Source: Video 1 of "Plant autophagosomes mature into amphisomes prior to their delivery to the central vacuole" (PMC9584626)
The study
The authors look for proteins that act on autophagosomes, the double-membraned vesicles that carry cell material to the vacuole, in the plant Arabidopsis thaliana. They study CFS1, a protein with FYVE and SYLF domains that had earlier been linked to autophagy.

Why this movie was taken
It is part of mapping where CFS1 is in living cells. Epidermal cells in the root elongation zone of 5-day-old seedlings carry GFP-ATG8A (green, the autophagosome marker) and mCherry-CFS1 (magenta), both driven by the UBQ promoter; overlap of the two colours looks white. Seedlings were kept in medium with 150 mM NaCl for 1 h before imaging to induce autophagy. Single merged panel, spinning disc confocal, the two colours recorded at the same time by two cameras. One image per second for 60 s; the clock is printed at top right. Scale bar 10 µm.

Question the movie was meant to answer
How are the CFS1 and ATG8A signals distributed over time relative to each other, and how does each behave?

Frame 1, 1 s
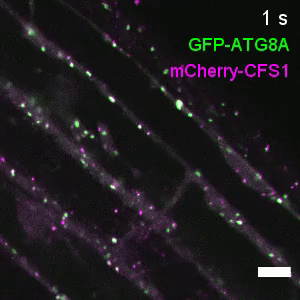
Root epidermal cells in the elongation zone are mostly vacuole, so their cytoplasm is squeezed into thin layers along the walls and occasional strands; here the dark interiors are probably vacuoles, bordered by faintly labelled cytoplasm. In autophagy, ATG8 is attached to lipid on the growing phagophore and stays on the closed autophagosome, whose outer membrane eventually fuses with the tonoplast to release the inner vesicle for degradation. FYVE domains typically bind PI3P, a lipid found on autophagic and endosomal membranes, so CFS1 could be recruited to either. The movie tests whether CFS1 and ATG8A merely meet or stay together on the same moving compartment.

After an hour of salt, the cells already hold many ATG8A puncta, consistent with active autophagy, though no unstressed cell is shown for comparison. Both proteins also keep a diffuse cytoplasmic pool. CFS1 is concentrated on many of the ATG8A structures, including several bright ones along the cell edges, but the match is partial: some puncta carry mainly ATG8A, others mainly CFS1. The CFS1-rich ones may be endosomes or autophagosomes with little ATG8A. Some paired signals sit side by side, which could mean neighbouring compartments or separate domains on one. Only shared movement over time can establish a lasting association.

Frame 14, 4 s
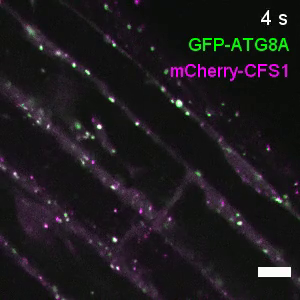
Over these 3 s the shared and separate compartments begin to sort themselves out by movement. Several structures carrying both ATG8A and CFS1 keep both signals: the large one on a cell edge and a bright one in the lower cells barely move, while another along a thin cytoplasmic layer shifts about 1 µm with its signals still together. That favours CFS1 residing on these autophagosomes over a chance crossing, though 3 s is short.

Some neighbours prove to be separate. A CFS1-rich punctum slides past an ATG8A-bearing cluster and continues about 4–5 µm along the cytoplasm, leaving the cluster behind; a CFS1-rich body lower down also draws away from its ATG8A neighbours. Speeds near 1.5 µm/s fit the actin–myosin transport known in plant cells, and are too directed for simple diffusion.

In a small patch of cytoplasm, an ATG8A punctum becomes richer in CFS1 as it moves, perhaps through recruitment, a change in focus or an overlapping neighbour.

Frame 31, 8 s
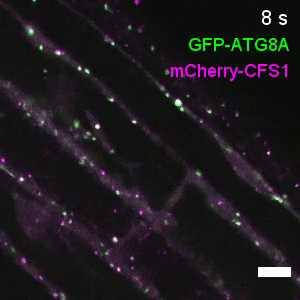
Autophagosomes carrying both ATG8A and CFS1 now keep both signals while travelling, which is stronger evidence for shared residence than staying paired at rest. One in the lower left cells advances about 2.5 µm over the 4 s and remains strongly positive for both. Another, on a thin cytoplasmic layer between two cells, creeps about 1 µm with both signals intact, and the large one on the cell edge stays nearly anchored.

The CFS1-rich punctum that had passed the ATG8A cluster keeps going steadily for roughly another 4 µm without visibly gaining ATG8A, while the cluster stays behind. CFS1 therefore also rides on a separate mobile compartment, possibly an endosome.

Motion is uneven even within one cell's cytoplasm: some puncta stay put while others run in opposite directions along different edges. That suggests individual attachment to actin–myosin tracks rather than uniform flow. Behind the travelling autophagosome in the lower left cell, a thin double-positive structure lengthens to about 6–7 µm. It is drawn out in several successive images while its front advances only 1–2 µm/s, so it is a real elongated compartment or a tight file of vesicles, not a fast one smeared during exposure.

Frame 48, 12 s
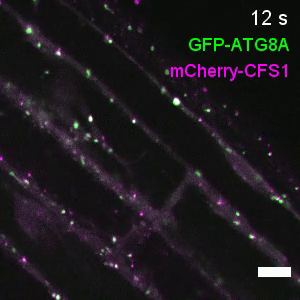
Autophagosomes carrying both proteins switch between pausing and travelling without losing either signal. In the isolated patch of cytoplasm, the bright double-positive one stays nearly still at first, then runs about 3 µm along the strand, mostly in the last 2 s, while its ATG8A-rich neighbour stays put. Another, in the lower right cell, moves about 3 µm along its edge with both signals. Stop-and-go motion of this kind probably reflects intermittent engagement with actin tracks. Because CFS1 stays on through both phases, its association does not seem to depend on movement.

Autophagosomes also meet. Along one thin cytoplasmic layer, two ATG8A puncta about 2.5 µm apart close into a single elongated signal by about 10 s, and a small ATG8A-rich neighbour becomes indistinguishable from the large double-positive body. These could be clustering, tethering or fusing, or just overlapping below the resolution limit; whether they separate again will help tell.

A CFS1-rich punctum without obvious ATG8A also appears in the isolated patch, probably moving into focus.

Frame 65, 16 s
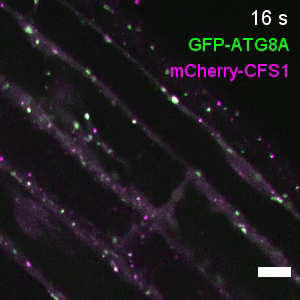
Some autophagosome encounters now look transient. The elongated ATG8A signal I described as two puncta closing together again resolves into two, almost 3 µm apart. If these are the same pair, they overlapped or were briefly tethered rather than fused. In the lower right cell, two autophagosomes carrying ATG8A and CFS1 approach from about 6 µm to 1.5 µm apart: the one already running keeps its direction, and the other, which had crept slightly the opposite way, turns and moves 1–2 µm to meet it.

CFS1 persists on resting autophagosomes: one bright double-positive body on a thin cytoplasmic layer stays fixed, and the large edge body barely shifts. In the isolated patch, the double-positive body slows to about 1 µm over 4 s. A CFS1-rich punctum follows it for about 3 µm, passing an ATG8A punctum without visibly gaining ATG8A. Another CFS1-rich carrier in the outermost cell travels about 6 µm, near 1.5 µm/s, supporting a separate mobile pool.

A bright double-positive body that had been nearly fixed in the lower cells loses more than a third of both signals in step and blurs, and one ATG8A punctum on a thin layer fades around 13 s. Both are probably leaving focus; delivery to the vacuole cannot be inferred.

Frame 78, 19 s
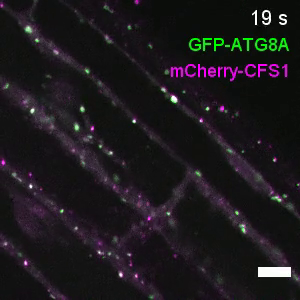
Autophagosomes keep CFS1 while moving, and the separate CFS1-rich pool remains distinct. In the isolated patch, the double-positive body speeds up again, covering about 2.5 µm in 3 s while its large ATG8A-rich neighbour stays put. The CFS1-rich punctum behind it advances only about 1 µm, so their gap widens, which shows they are independent carriers even on what may be the same track. In the lower cells, another autophagosome carrying both proteins moves about 2 µm, mostly after 17 s.

The two autophagosomes that approached each other in the lower right cell stay pressed together as one elongated, bright body, consistent with tethering or a shared stopping place; fusion cannot be resolved.

An ATG8A punctum appears beside the transverse wall by 17 s and persists. That is probably an autophagosome entering focus, since autophagosome formation generally takes minutes. In the outermost cell, a CFS1-rich punctum shows more ATG8A as it moves; recruitment, overlap or focus could explain this.

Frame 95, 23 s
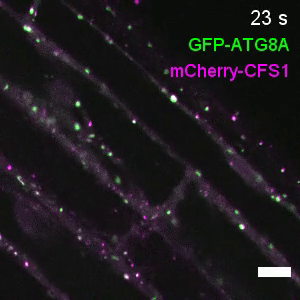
Autophagosomes still carry CFS1 as they move, but the balance of the two proteins is not constant on every one. In the lower left cell, a double-positive autophagosome advances about 2.5–3 µm, mostly after 21 s; the elongated double-positive structure behind it shifts about 2 µm, while an ATG8A-rich punctum ahead stays put. The double-positive body that ran along the isolated patch loses about 40% of its CFS1 by 20–21 s and less of its ATG8A, then regains that CFS1 by 23 s. So quick a return suggests a change in focus or a turn of an uneven body more than CFS1 leaving. A nearly stationary autophagosome beside the patch also becomes relatively ATG8A-rich from about 21 s without recovering; there, CFS1 loss and a focus change both remain possible.

The pair pressed together in the lower right cell becomes one compact double-positive body, from closer packing, rotation or perhaps fusion.

The separate CFS1-rich pool stays mobile: in the outermost cell one carrier runs about 4.5 µm, leaving an ATG8A-bearing neighbour behind, with another moving about 4 µm the same way. A third, on the adjacent thin layer, goes about 1.5 µm the opposite way, which again argues against bulk flow across the tissue.

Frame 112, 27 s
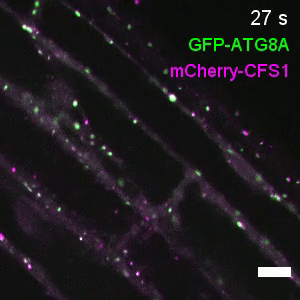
Carriers in the outermost cell speed up together while most autophagosomes in the neighbouring cytoplasm hold nearly still. The brightest CFS1-rich carrier runs about 6 µm, slowly until 25 s and then faster, leaving its dim ATG8A-bearing neighbour behind. Below it, a dimmer compartment with both proteins covers about 7 µm, passes a stationary CFS1-rich punctum and keeps both signals. A third moves about 3 µm the same way. Their shared direction suggests a common set of actin tracks or local streaming, but the stationary puncta argue against the whole layer being swept along.

The body at the end of the isolated patch gains about a quarter more CFS1 while its ATG8A stays level, so its earlier ATG8A-rich phase was not a lasting loss of CFS1.

In the lower right cell, the compact double-positive body becomes elongated again, with its two signals slightly offset. That weakens fusion as the explanation and favours two tethered autophagosomes rotating, or one uneven structure.

The elongated double-positive structure in the lower left cell moves another 2–3 µm toward a slower double-positive autophagosome. A bright double-positive body in the lower cells fades, probably by leaving focus; vacuolar delivery would look similar here.

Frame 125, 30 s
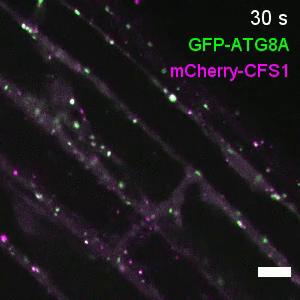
Autophagosomes meet other autophagosomes and CFS1-rich carriers here, and proximity alone does not mix their contents. In the lower left cell, the elongated double-positive structure travels roughly 4 µm, catches up with the resting double-positive autophagosome and becomes one bright body with it by 30 s. Because one arrives while the other waits, a shared stopping place or tethering is likely, but fusion and overlap remain possible. Nearby, a small ATG8A punctum moves 3–4 µm and draws alongside the ATG8A-rich one without slowing.

Along the lowest edge, a double-positive autophagosome appears to overtake a slower CFS1-rich punctum: they overlap at 29 s, then reappear in reversed order, each with its own ATG8A:CFS1 balance. That supports two distinct compartments sharing a route.

In the outermost cell, the CFS1-rich carrier and the dimmer double-positive one continue another 4–5 µm, whereas in the isolated patch a CFS1-rich punctum closes 3–4 µm toward the slower double-positive body. The large edge autophagosome still holds both proteins at rest.

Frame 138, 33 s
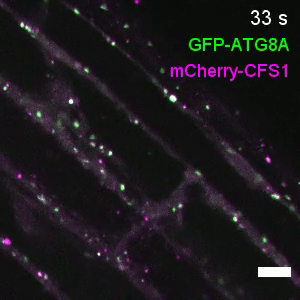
Autophagosome clusters loosen here, which argues against the fusion I left open. In the lower left cell, the bright body formed by the meeting at 30 s spreads over about 3 s into a dimmer, uneven group of spots, still holding both proteins. Tethered or crowded autophagosomes would do this, although rotation or a focus change could contribute. In the lower right cell, the brighter end of the double-positive pair runs back about 2 µm and a fainter part trails behind, as if two compartments were separating.

Along the lowest edge, the CFS1-rich punctum and the double-positive autophagosome travel on together, but the gap between them roughly doubles to 2 µm, confirming separate carriers. Another double-positive autophagosome in the lower cells covers about 5 µm with both signals intact.

The outermost CFS1-rich carrier runs about 6 µm, leaving its dim neighbours behind, while another CFS1-rich punctum moves about 2 µm the opposite way, toward the stationary large autophagosome. Whether it docks there remains to be seen.

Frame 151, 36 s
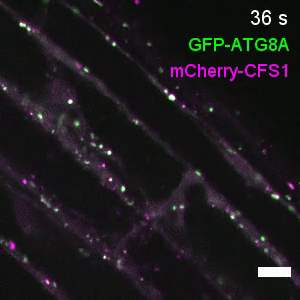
Autophagosome associations loosen further in some places, while CFS1 stays on the members. In the lower right cell, the main body of the double-positive pair slips back about another 1 µm and the fainter part stays put, widening their gap to nearly 4 µm. This supports two compartments that were tethered or crowded rather than fused. The group in the lower left cell stretches along the strand, still positive for both proteins.

Transport remains individually paced. In the cytoplasm above that group, an autophagosome carrying both proteins moves about 3.5 µm, slowing as it nears a stationary ATG8A-bright one, while a CFS1-rich punctum behind it covers only 1.5 µm. The outermost CFS1-rich carrier accelerates, covering about 10 µm at 3–4 µm/s. That is still plausible for plant myosin, perhaps helped by local streaming.

The CFS1-rich punctum heading for the large edge autophagosome does not dock; it stalls about 4 µm away. Approach alone therefore does not show delivery of CFS1.

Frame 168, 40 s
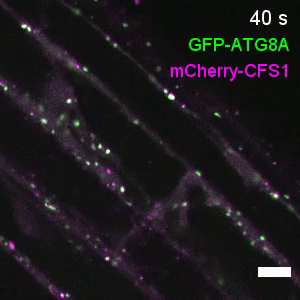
A CFS1-rich carrier passes a double-positive compartment without stopping at it. In the lower left cell it runs about 5 µm, overlaps a dim, nearly still compartment carrying both proteins around 37–38 s, then emerges ahead of it still CFS1-rich but with less than half its earlier CFS1 signal by 40 s. Meanwhile the dim compartment brightens by about half in CFS1 and by a third in ATG8A. Handing over CFS1 alone would not raise ATG8A, so a focus change is the simpler reading, though some transfer is not excluded. Just beyond, the stretched double-positive group tightens against its ATG8A-rich neighbour into one curved body, so these autophagosomes cluster reversibly, probably through shared tethers or crowding.

Along the lowest edge, the CFS1-rich punctum and its double-positive partner advance another 5–6 µm, their gap narrowing slightly: they share a route but are paced separately.

The ATG8A:CFS1 balance also shifts beside the isolated patch, where one double-positive punctum dims and gives way to several small CFS1-rich spots. An autophagosome leaving focus among CFS1 compartments, or breakup of a cluster, could explain this. The bright autophagosomes nearby stay put and keep both proteins.

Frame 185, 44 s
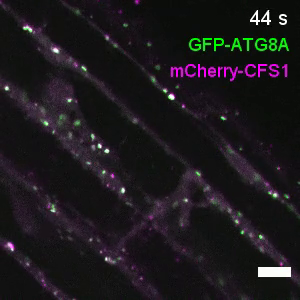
Double-positive autophagosomes gain and keep both signals as a unit. In the upper-left thin layer, one brightens in both ATG8A and CFS1 over about 2 s as it runs roughly 5 µm away from a nearly still CFS1-rich punctum and its ATG8A-rich neighbour. It most likely rose into focus, since the signals appear together and too fast for autophagosome formation.

In the isolated patch, a row of double-positive autophagosomes stays put while, along the opposite edge, an ATG8A-rich punctum moves about 3 µm, closing on a CFS1-rich one that covers 2 µm. They remain distinct.

Clusters keep rearranging. In the lower left cell the curved group folds into a compact body, and the dimmed CFS1-rich carrier catches up with it at 42–43 s and lies against its flank by 44 s. The CFS1-rich part there has therefore arrived from outside rather than sorted out of the group, and so far it stays distinguishable. On the lowest edge, the large CFS1-rich body now abuts a double-positive signal, offset from it, which suggests contact rather than conversion.

A faint cytoplasmic strand appears near the transverse wall, probably actin-driven remodelling or a shift into focus.

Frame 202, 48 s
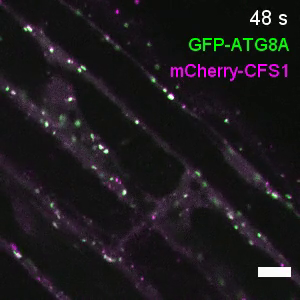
Autophagosome clusters open again and release members with distinct ATG8A:CFS1 balances. In the lower left cell, the compact group unpacks from about 46 s: its ATG8A-rich part stays put while a part carrying both proteins stretches 2–3 µm along the strand. The CFS1-rich carrier that had reached the group's flank slips between the two by 46 s, then can no longer be separated from the near end of the departing part, which looks richer in CFS1. It may be travelling with that part, overlapping it or joining it. Another double-positive punctum comes back toward the group at about 1.3 µm/s.

On the lowest edge, the double-positive compartment draws about 2.5 µm ahead of the CFS1-rich body, supporting contact without conversion. A bright double-positive spot near the left end of the isolated patch's cytoplasm resolves into a stationary ATG8A-rich punctum and one with both proteins about 2 µm on, a reminder that overlap can exaggerate sharing.

Farther along, the ATG8A-rich punctum advances about 3 µm behind CFS1-rich spots, still distinct. Near the transverse wall, the cytoplasmic strands lose definition, through remodelling or a focus change.

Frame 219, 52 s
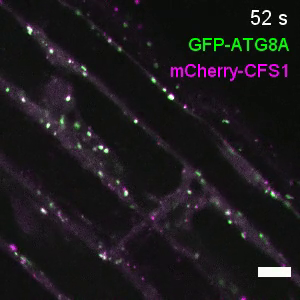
Autophagosomes that had been crowded together keep parting, each with its own ATG8A:CFS1 balance. In the lower left cell, a double-positive one travels about 5–6 µm steadily, passing the stationary ATG8A-rich punctum. Both signals brighten together, more likely a rise into focus than recruitment of CFS1 alone. On the neighbouring track, the stretched double-positive structure creeps 1–2 µm the opposite way and breaks into spots, one of them CFS1-rich again by 52 s, so it probably was several compartments, perhaps including the carrier that had reached the cluster.

On the lowest edge, the double-positive compartment moves another 2 µm from the nearly still CFS1-rich body, exposing a small ATG8A-rich punctum between them. The pair that resolved at the left end of the isolated patch's cytoplasm separates further, to almost 6 µm, as only the double-positive member moves.

At the patch's far end, a CFS1-rich punctum advances about 3 µm and abuts a resting double-positive autophagosome, with an ATG8A-rich one following. This could be docking, though earlier contacts were transient.

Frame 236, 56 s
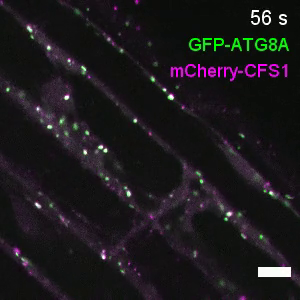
Contact again fails to make a CFS1-rich carrier a visible part of an autophagosome. At the far end of the isolated patch, the CFS1-rich punctum that abutted the double-positive autophagosome can no longer be distinguished by about 53 s. The autophagosome's CFS1 rises by about a quarter during the overlap but largely falls back by 54–56 s, so passing or departure from focus is at least as likely as docking. The following ATG8A-rich punctum moves nearly 3 µm and comes to rest against it.

In the same cytoplasm, a double-positive autophagosome runs about 5 µm, mostly between 53 and 55 s, its CFS1 signal briefly leading, perhaps in a closely travelling partner.

The ATG8A:CFS1 balance shifts both ways nearby. One ATG8A-rich punctum brightens and looks more CFS1-positive while moving 2–3 µm, through recruitment or focus. Another, initially double-positive, dims and resolves into two ATG8A-rich spots, possibly an unpacking cluster.

On the lowest edge, the CFS1-rich body advances about 1.5 µm onto the small ATG8A-rich punctum. The mixed compartment ahead creeps on as well and begins to show separate ATG8A-rich and CFS1-rich parts, so it too may be more than one compartment.

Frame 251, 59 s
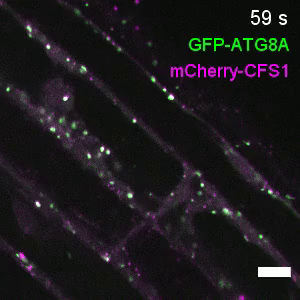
Autophagosomes end the minute as they began: many carry CFS1 whether moving or resting, while a separate CFS1-rich pool travels alongside. The large edge autophagosome and the bright double-positive one in the lower left cell stay fixed with both signals intact. In the isolated patch, several double-positive autophagosomes shift 0.7–2 µm the same way, a small shared movement that could reflect slow local streaming.

On the lowest edge, the CFS1-rich body advances about 2 µm past a small, nearly still ATG8A-rich punctum. The mixed compartment ahead comes apart: its CFS1-rich part moves about 2 µm on and its ATG8A-rich part stays behind, next to the arriving CFS1-rich body. What looked like one double-positive compartment was therefore probably at least two in close contact, and passing still does not show conversion.

At the patch's far end, the ATG8A-rich punctum resting against the double-positive autophagosome merges into one compact outline by about 59 s. Earlier pairs separated again, so overlap or tethering is as likely as fusion. Across the movie, persistent co-movement supports CFS1 residing on many autophagosomes; vacuolar delivery is not shown.

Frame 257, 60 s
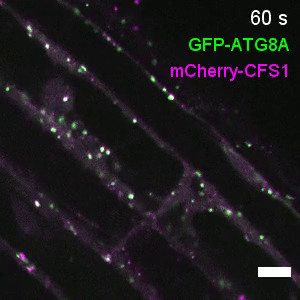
Most autophagosomes hold their position over this last second, and the double-positive ones keep both ATG8A and CFS1. The large one on the cell edge and the bright one in the lower left cell barely shift, so CFS1 residence at rest lasts to the end of the recording.

The clearest movement is near the transverse wall, where a small ATG8A-rich punctum with some CFS1 backs about 1 µm away from a larger, nearly still double-positive autophagosome along the border of the vacuole. One moves while its neighbour stays, so this again looks like individual transport, probably on actin. On the lowest edge, the CFS1-rich compartment that pulled out of the mixed one advances roughly 0.5 µm, while the large CFS1-rich body and the ATG8A-rich part beside it stay nearly still, each keeping its own balance.

A small CFS1-rich punctum in the lower cells disappears, most likely out of focus. The close pair at the isolated patch's far end remains one compact outline, leaving fusion or tethering undecided.

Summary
After an hour of salt, root epidermal cells contain many ATG8A puncta, probably autophagosomes, in the thin cytoplasm around dark, probable vacuoles. CFS1 is concentrated on most of them at 1 s and still at 60 s; both proteins also have a diffuse pool. The double-positive body on a cell edge can be followed throughout: it creeps about 3 µm, mostly before 20 s, and keeps both signals. Others pause and run, as in the isolated patch at 8–19 s and the lower left cell at 19–30 s, with both proteins moving together. The ratio is not fixed: the patch body's CFS1 dips relative to ATG8A around 20 s and recovers by about 30 s. Motion is probably actin–myosin transport. A thin double-positive structure up to 6–7 µm long persists in the lower left cell (5–27 s). Separate CFS1-rich carriers travel too, one reaching 3–4 µm/s at 33–36 s, and some puncta are mainly ATG8A. Autophagosomes gather and often part again (12–16, 30–36 and 40–52 s). Labelled cytoplasm broadens near the transverse wall, mostly from 36 to 50 s, and the isolated patch joins its neighbouring layer, through remodelling or a focus change. Vacuolar delivery is not seen.

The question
CFS1 and ATG8A share most, but not all, puncta, and on shared ones they persist and move together. Across five time points, 85–91% of ATG8A puncta have a CFS1 punctum within 0.6 µm and 74–82% of CFS1 puncta have ATG8A, against at most 12% of ATG8A puncta when one channel is shifted; crowding and compression make these approximate. The movie answers clearly for co-residence over seconds to a minute: the edge body at 1, 16, 33, 48 and 60 s shows lasting overlap at rest, and travelling double-positives at 4–8, 16–19 and 48–52 s show co-movement. Simultaneous recording makes a time lag between channels an unlikely cause. CFS1-rich and ATG8A-rich puncta (16, 33 and 60 s) show that overlap is incomplete. The movie answers only partly how each behaves: recruitment order, fusion and CFS1 function remain unresolved, and no unstressed cell is shown.

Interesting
1. A large CFS1-rich body on the lowest edge repeatedly abuts a mixed compartment (44–60 s), which splits into ATG8A-rich and CFS1-rich parts at 56–60 s. The body could be an endosome or multivesicular body, or an acidified compartment in which GFP is quenched. CFS1 has been found on a subset of ESCRT-I-positive late endosomes (PMC5561093), and another movie of this study shows it partly overlapping VPS23A. Contact: fairly sure; identity: a guess. Test with three-colour imaging of ATG8A, CFS1 and VPS23A or ARA7, electron microscopy of the same structures, and a pH-tolerant tag on ATG8A.

2. Clusters form and loosen while members keep distinct ATG8A:CFS1 balances (lower left cell, 30–52 s). A CFS1-rich carrier passes one compartment at 37–39 s, loses over half its signal, reaches the cluster at 42–44 s and becomes inseparable from a departing member. Tethers, shared stopping places or delivery could explain this. Moderately sure of contact, unsure of transfer, since crowded puncta can exchange identities and focus shifts. Test with super-resolution volumes, photoconverted CFS1 and ATG8A, actin disruption, and *cfs1* mutants.

3. A rounded area with diffuse CFS1 in the upper left, clearer from about 33 s, carries a bright double-positive punctum at its margin; a spindle-shaped area near the outermost cell and one in the lower left look similar. They may be nuclei with diffuse protein, or thick pockets of cytoplasm. Low confidence. Test with a histone marker, z-stacks and a free-mCherry control.

